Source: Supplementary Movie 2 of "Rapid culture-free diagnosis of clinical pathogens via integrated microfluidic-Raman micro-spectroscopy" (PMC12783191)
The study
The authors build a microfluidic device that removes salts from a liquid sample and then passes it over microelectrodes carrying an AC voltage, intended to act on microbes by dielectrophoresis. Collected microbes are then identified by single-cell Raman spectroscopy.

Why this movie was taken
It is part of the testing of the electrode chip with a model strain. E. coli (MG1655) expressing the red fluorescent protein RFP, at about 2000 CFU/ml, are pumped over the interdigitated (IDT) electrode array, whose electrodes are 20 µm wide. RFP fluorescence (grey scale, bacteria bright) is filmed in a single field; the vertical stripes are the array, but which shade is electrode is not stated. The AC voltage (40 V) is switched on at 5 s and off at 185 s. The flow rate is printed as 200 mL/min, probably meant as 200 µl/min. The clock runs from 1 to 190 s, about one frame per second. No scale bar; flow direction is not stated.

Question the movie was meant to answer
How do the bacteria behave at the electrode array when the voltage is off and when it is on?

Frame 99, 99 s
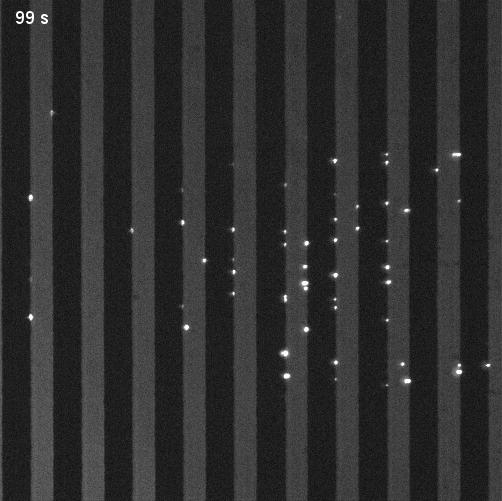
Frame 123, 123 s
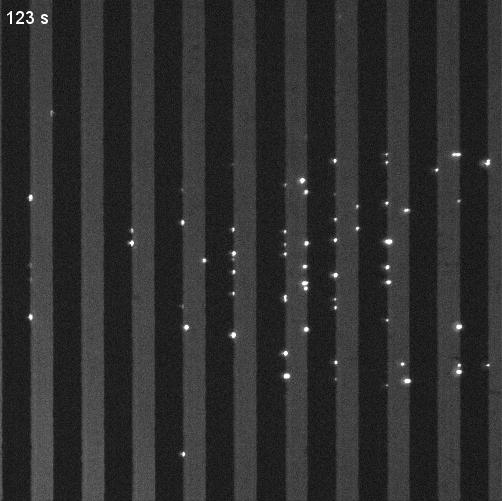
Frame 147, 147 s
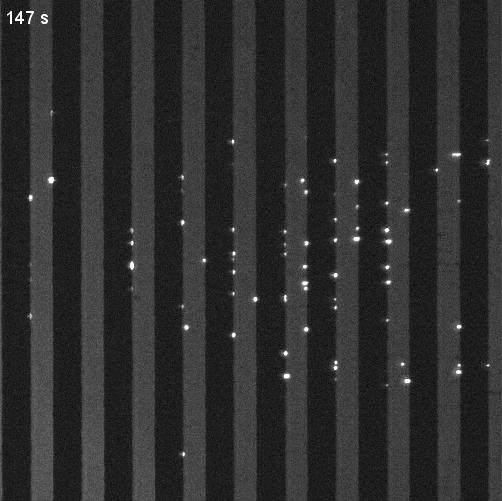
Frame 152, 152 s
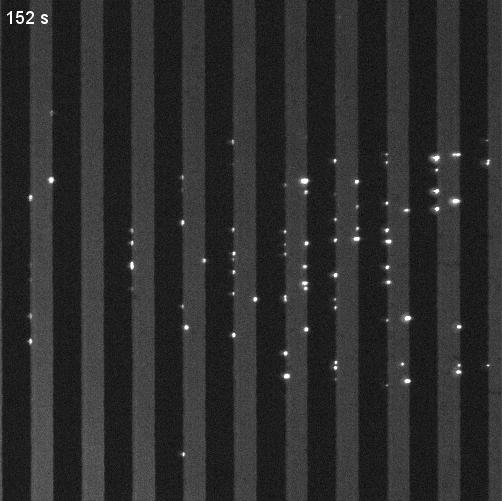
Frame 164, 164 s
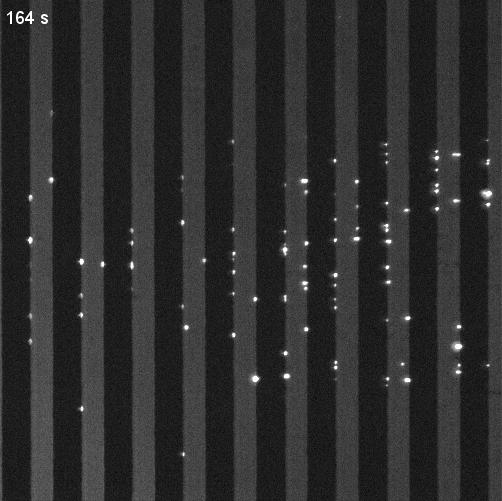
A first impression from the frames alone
Captives outline an arrowhead with a hollow core instead of a uniform band. Seen: on the presumed upstream stripes, captives form two separate groups along the edges. The stretch between them, roughly 80–90 µm long, stays empty to 185 s. One or two stripes farther in, the same stretch is densely filled. Farther still, the main group mostly narrows toward the level of that core, apart from a few stray cells. Earlier notes describe only a central band. Inference: cells at the margins of the stream may be slower or closer to the wall and stop at once, while faster or higher core cells travel several stripes before sinking into the trapping field. The deposit would then be a map of speed or height. Alternatives are two supply streams that merge, a local electrode defect, or chance in about 100 cells. A faint dark mark crosses one of these stripes near the middle of the gap, so a defect is a real rival.

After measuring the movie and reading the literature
Outer electrode stripes catch bacteria in two groups
In one movie, the two electrode stripes at the crowded side of the view caught bacteria only above and below an empty middle zone (0 of 25 capture sites inside it), while the stripes beyond caught many there; why this happens was not tested, and it did not clearly repeat in other movies.

What was seen. On the two light stripes at the crowded right margin, bacteria held by the field form an upper and a lower group, centres 140 µm apart. None of 25 capture sites used during the run lies in the 93 µm between them, against 50 of 91 on the other stripes. The place was picked after looking, so I scanned all stripes and gaps in shuffled data: 0 of 3000 shuffles matched. If close neighbours are counted once, as possible clumps, 0 of 15 remain against 43 of 79, with p between 0.003 and 0.0065. Before 145 s, 0 of 12 captures fell in the gap; 15 more came later, also none. The narrowing farther in rests on about ten sites and does not continue to the far stripes.

What went against a general rule. The same scan found no comparable gap in any of four other movies (p=0.07 to 0.32). At the fixed level the rightmost stripe of Movie 5 is poor in the core (6 of 35, uncorrected), Movie 8 is borderline with nine sites, Movie 3 has its emptiest core on the opposite side, and Movie 9 is filled. The paper's Fig. S5b and Fig. 4d show front stripes without a clear hollow. This is therefore a sound observation in one run, not a property of the device.

Cause, untested. Upstream of the traps the chip has two mirror-image focusing arms that end on wide bars beside an electrode-free lane, about 90-100 µm wide by my reading. Bacteria dragged along the floor by each arm could arrive as two streams and be caught first, while those in the middle arrive higher and are caught later. The match in width is suggestive only. Flow direction and the place of this field are inferred from Figs 4d, S5b and S6; cell height was not measured; and a cross electrode closes the lane. I give this 40%. The first reader's height idea on its own gets 20%; their speed idea is unlikely in a channel 30 µm high and at least 1 mm wide. A local fault gets 20%: the visible mark is about 3 µm tall and on one stripe, but a fault with no optical trace would explain the lack of repetition.

What is known. The source reports central focusing and front-stripe capture, and shows a tapering deposit. Chevron focusing into one central stream is in PMC6853802. The two-group deposit was not found in seven searches. Repeated runs with the field shifted to the lane exit, and reversed flow, would decide it.

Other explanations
1) Height (or speed) map of one stream, about 20%, nearly all for height. For: higher cells travel farther before capture. Against speed: channel 30 µm high and 1-2 mm wide (text and S5 disagree), mean speed 55-111 mm/s, so flow should be nearly flat across 200 µm (inference from channel shape). Untested: no height data.
2) Local electrode or surface fault, about 20%. For: clear in one movie only (0 of 4 repeats); a dark mark lies in the gap. Against: mark is about 3 µm tall on one stripe, gap is 93 µm on two stripes. A fault without an optical trace is not excluded; needs shifted field or reversed flow.
3) Chance or clumped arrival, about 15%. Against: corrected p=0.003-0.0065 after merging neighbours. For: one run, 15 independent right-hand sites, five movies looked at.
4) Trapped cells or AC fluid rolls changing later capture, about 5%. Against: 0 of 12 right-hand captures in the core before 145 s, when the field was sparser.

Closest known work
PMC12783191 (source, opened): same chip, tapering deposit; no empty core described. PMC6853802 (opened), the nearest other paper: chevron pDEP electrodes carry cells from two edge streams along the arms to a central peak; same focusing principle, but arms meet at a tip and no trap array follows. PMC7911595 (opened, Methods passages only): bacteria aligned on one electrode rail. PMC7407175 (abstract only): model of a focuser followed by a separator. Seven searches returned no title or opening about a two-group trap deposit; openly licensed papers only. Left as new: the two-group deposit with an empty core on two stripes, in one run.

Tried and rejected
Flow direction from release streaks or one-frame spots: frame rate far too low; residual spots at release are fading captives at their old positions. Replication with the place left free: fails in 4 of 4 comparable movies. Fixed-level replication: one uncorrected positive stripe (Movie 5), one borderline (Movie 8), one opposite (Movie 3), one absent (Movie 9). Sideways speed as cause: unlikely from channel shape, not measured. Visible dark mark as sole cause: too small. Movie 1: 87 sites, no usable match. Clock text detected as events was excluded.

